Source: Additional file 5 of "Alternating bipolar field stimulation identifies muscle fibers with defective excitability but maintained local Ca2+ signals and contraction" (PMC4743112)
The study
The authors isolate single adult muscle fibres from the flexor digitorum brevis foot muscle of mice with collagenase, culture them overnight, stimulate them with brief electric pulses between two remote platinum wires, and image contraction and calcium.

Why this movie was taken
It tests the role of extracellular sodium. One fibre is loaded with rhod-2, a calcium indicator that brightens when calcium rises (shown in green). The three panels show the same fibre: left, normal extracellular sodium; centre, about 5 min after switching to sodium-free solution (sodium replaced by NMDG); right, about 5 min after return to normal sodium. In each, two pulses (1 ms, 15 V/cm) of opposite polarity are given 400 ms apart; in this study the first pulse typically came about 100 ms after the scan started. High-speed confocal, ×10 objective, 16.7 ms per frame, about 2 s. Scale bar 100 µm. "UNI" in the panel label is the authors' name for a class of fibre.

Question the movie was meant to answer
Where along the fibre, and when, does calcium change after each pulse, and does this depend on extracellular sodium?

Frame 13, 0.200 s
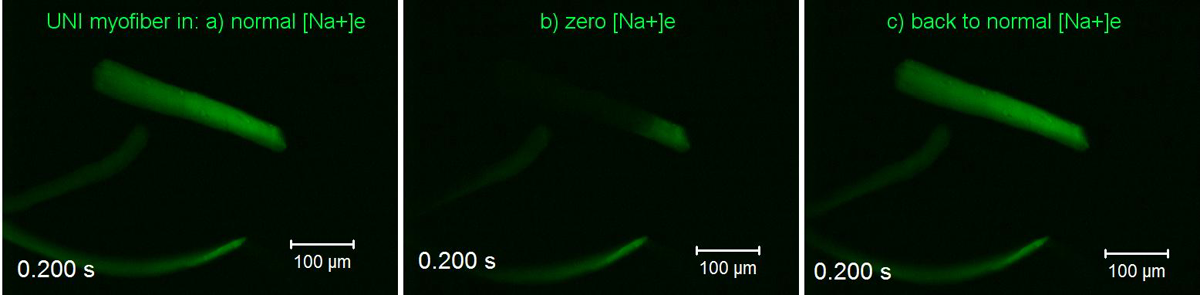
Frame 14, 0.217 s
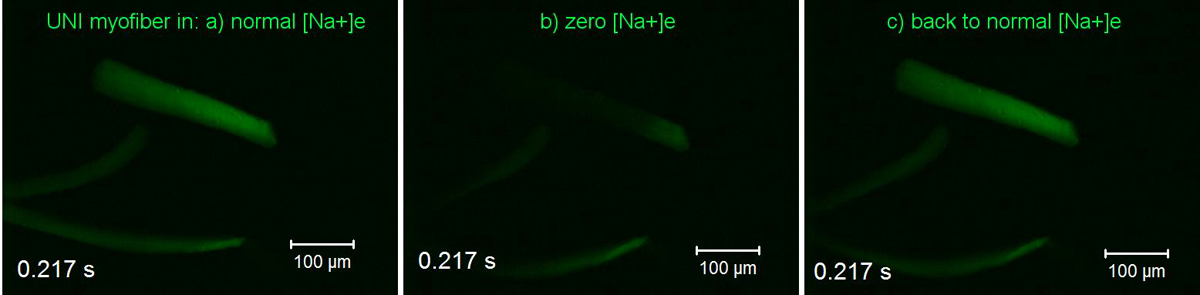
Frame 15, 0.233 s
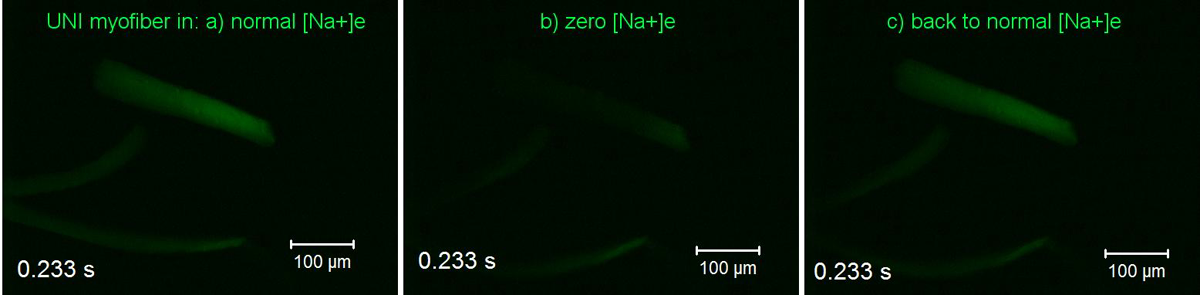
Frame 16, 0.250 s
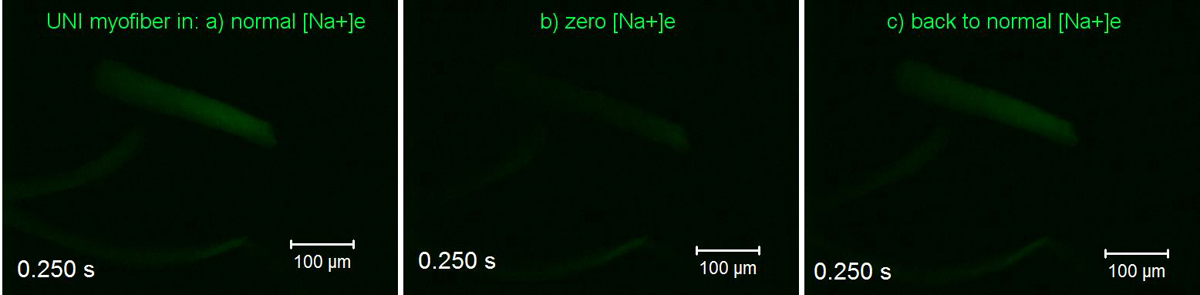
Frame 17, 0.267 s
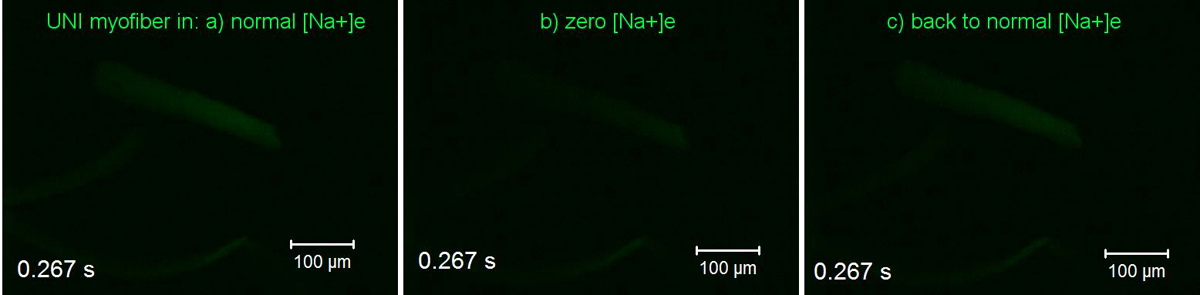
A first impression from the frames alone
Field polarity leaves a mark on the calcium transient even when the whole fibre responds. Seen: after pulse 2 the narrow half fades faster (about 16% of its rise left at 0.650 s, versus about 26% at the matching time after pulse 1), while the broad end keeps slightly more. The same shift recurs after washout. Each time, the slower end is the one that responds alone without sodium. Inference: an action potential should erase polarity, so the field may prolong or enlarge release at the cathode-facing end, perhaps by adding to Cav1.1 activation. 'Uniform' fibres may therefore carry a hidden local component. Calcium left from the first transient would not readily explain opposite changes at the two ends.

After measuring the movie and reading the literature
Pulse direction still biases calcium in one fibre
In one mouse muscle fibre that lit up end to end after each electric pulse, the half facing the negative electrode kept more calcium signal in both normal-sodium recordings, but whether pulse direction itself causes this was not tested.

What cannot be settled comes first: every movie uses the same two pulses in the same order, so polarity and order were never separated. All 40 calls are used and no available movie would separate them. The cause is therefore untested.

What is seen: a resting fibre in an electric field is depolarized at the end facing the cathode and hyperpolarized at the other. In an excitable fibre this should only trigger an action potential, with calcium released alike everywhere. In one fibre, in both normal-sodium recordings, the response was whole-fibre but not alike. Comparing pulse 2 with pulse 1 in segments that follow the shortening fibre, the broad half gained and the narrow half lost: about +8% and -13% at the peak, about +40% and -35% fifty milliseconds later in panel a, and somewhat less after washout. The crossover lay at mid-fibre and the total barely changed. Without sodium, the narrow end alone answered pulse 1 and the broad end pulse 2, so the favoured half was the cathode-facing one.

Movement is the chief danger. In this fibre the imbalance is clear when sideways displacement is near zero and has largely faded while the displacement persists; edges stay equally sharp in panel a. Movement in depth was not measured.

Elsewhere the support is mixed. The pre-TTX fibre of Additional file 4, the only other uniform fibre with known polarity, has the predicted order of halves (0.64 versus 0.94), but its tip is opposite (1.25), its other half does not gain, and it swings widely. Additional file 3 shows a weaker gradient of unknown polarity. Two neighbouring fibres in the main movie do not support the prediction, though they move through the measuring regions. The authors' report that uniform fibres ignore pulse duration, and the weaker gain at the broad tip, also count against.

The best explanation remains a local, field-driven change in voltage-sensor activation riding on the action potential, slightly better than even. Gain at the cathode and loss at the anode cannot be separated, and larger release alone could slow the decay.

The source paper, which I opened, gives the direct mechanism for inexcitable fibres and says the propagated response obscures it. Fig. 4d,f plots unequal transients without comment, with end labels apparently opposite to the movie, a discrepancy I cannot resolve. Seven searches found no report of the bias. What is new is small: a polarity-linked bias inside one whole-fibre response, worth a same-polarity test in a contraction-blocked fibre.

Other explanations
1. Movement or tilt (about 20%). For: the fibre bends differently after each pulse; in the pre-TTX fibre this is large. Against, in the main fibre: the ratio is already large at near-zero displacement (k1) and has largely faded by k10 while displacement remains; edges equally sharp in panel a. Depth (z) movement was not measured.
2. Pulse order combined with a difference between the halves (about 13%): buffer loading, store depletion, inactivation. For: totals fall 4-8% at pulse 2; resting signal before pulse 2 is about 20-40% above the first baseline; order is the same in every movie. Against: a pure order effect would not raise one half and lower the other, and the second fibre of known polarity has the predicted order of halves.
3. Unequal mechanical loading alters calcium (about 8%). For: halves shorten unequally. Against: the imbalance precedes most of the shortening.
4. Scan timing, display scaling or gamma (about 4%). These should not reverse sign between halves over several frames; gamma changes size only.
Conduction delay is too short to matter (inferred: under 1 ms for 300 µm against differences lasting over 50 ms).

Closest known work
PMC4743112 (source, opened): direct cathode-end Cav1.1-driven release when sodium channels are blocked or sodium is absent. The same mechanism is proposed here. Left as new: the end-to-end bias in a fibre that responds over its whole length, measured in one fibre.
PMC10163276 (passages opened): same laboratory, FDB fibres stimulated with alternating polarity and selected for responding to both; treated as propagated action potentials. No end-by-polarity comparison in the passages read.
PMC8588460 (search abstract only): polar asymmetry of calcium entry by electroporation in cardiac myoblasts; a different mechanism.
PMC10771458 (search abstract only): calcium and force in FDB fibres during shortening and lengthening; relevant to the mechanical rival.
Seven searches found no report of the effect. Older physiology outside the open collection was not searched.

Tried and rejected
Saturation and repeated frames: not found in the main movie. Uniform carry-over from the first transient: separate baselines used and the effect stays. Focus or tilt judged by lateral displacement and edge width: does not track the signal in the main fibre. Neighbouring fibres as replicates: they did not support the prediction (bottom tip 1.16-1.30, middle tip 1.03-1.14, middle body about 1.0; bottom mid 0.71-1.0), but moved through fixed regions and in panel c did not respond to pulse 2, so they are weak evidence rather than a clean test. First segmentations of the other movies cut off fibre ends or failed on baselines, corrected in checks. The TTX zone on fibre coordinates in a check captured only one end and was discarded; image positions in a check were used.

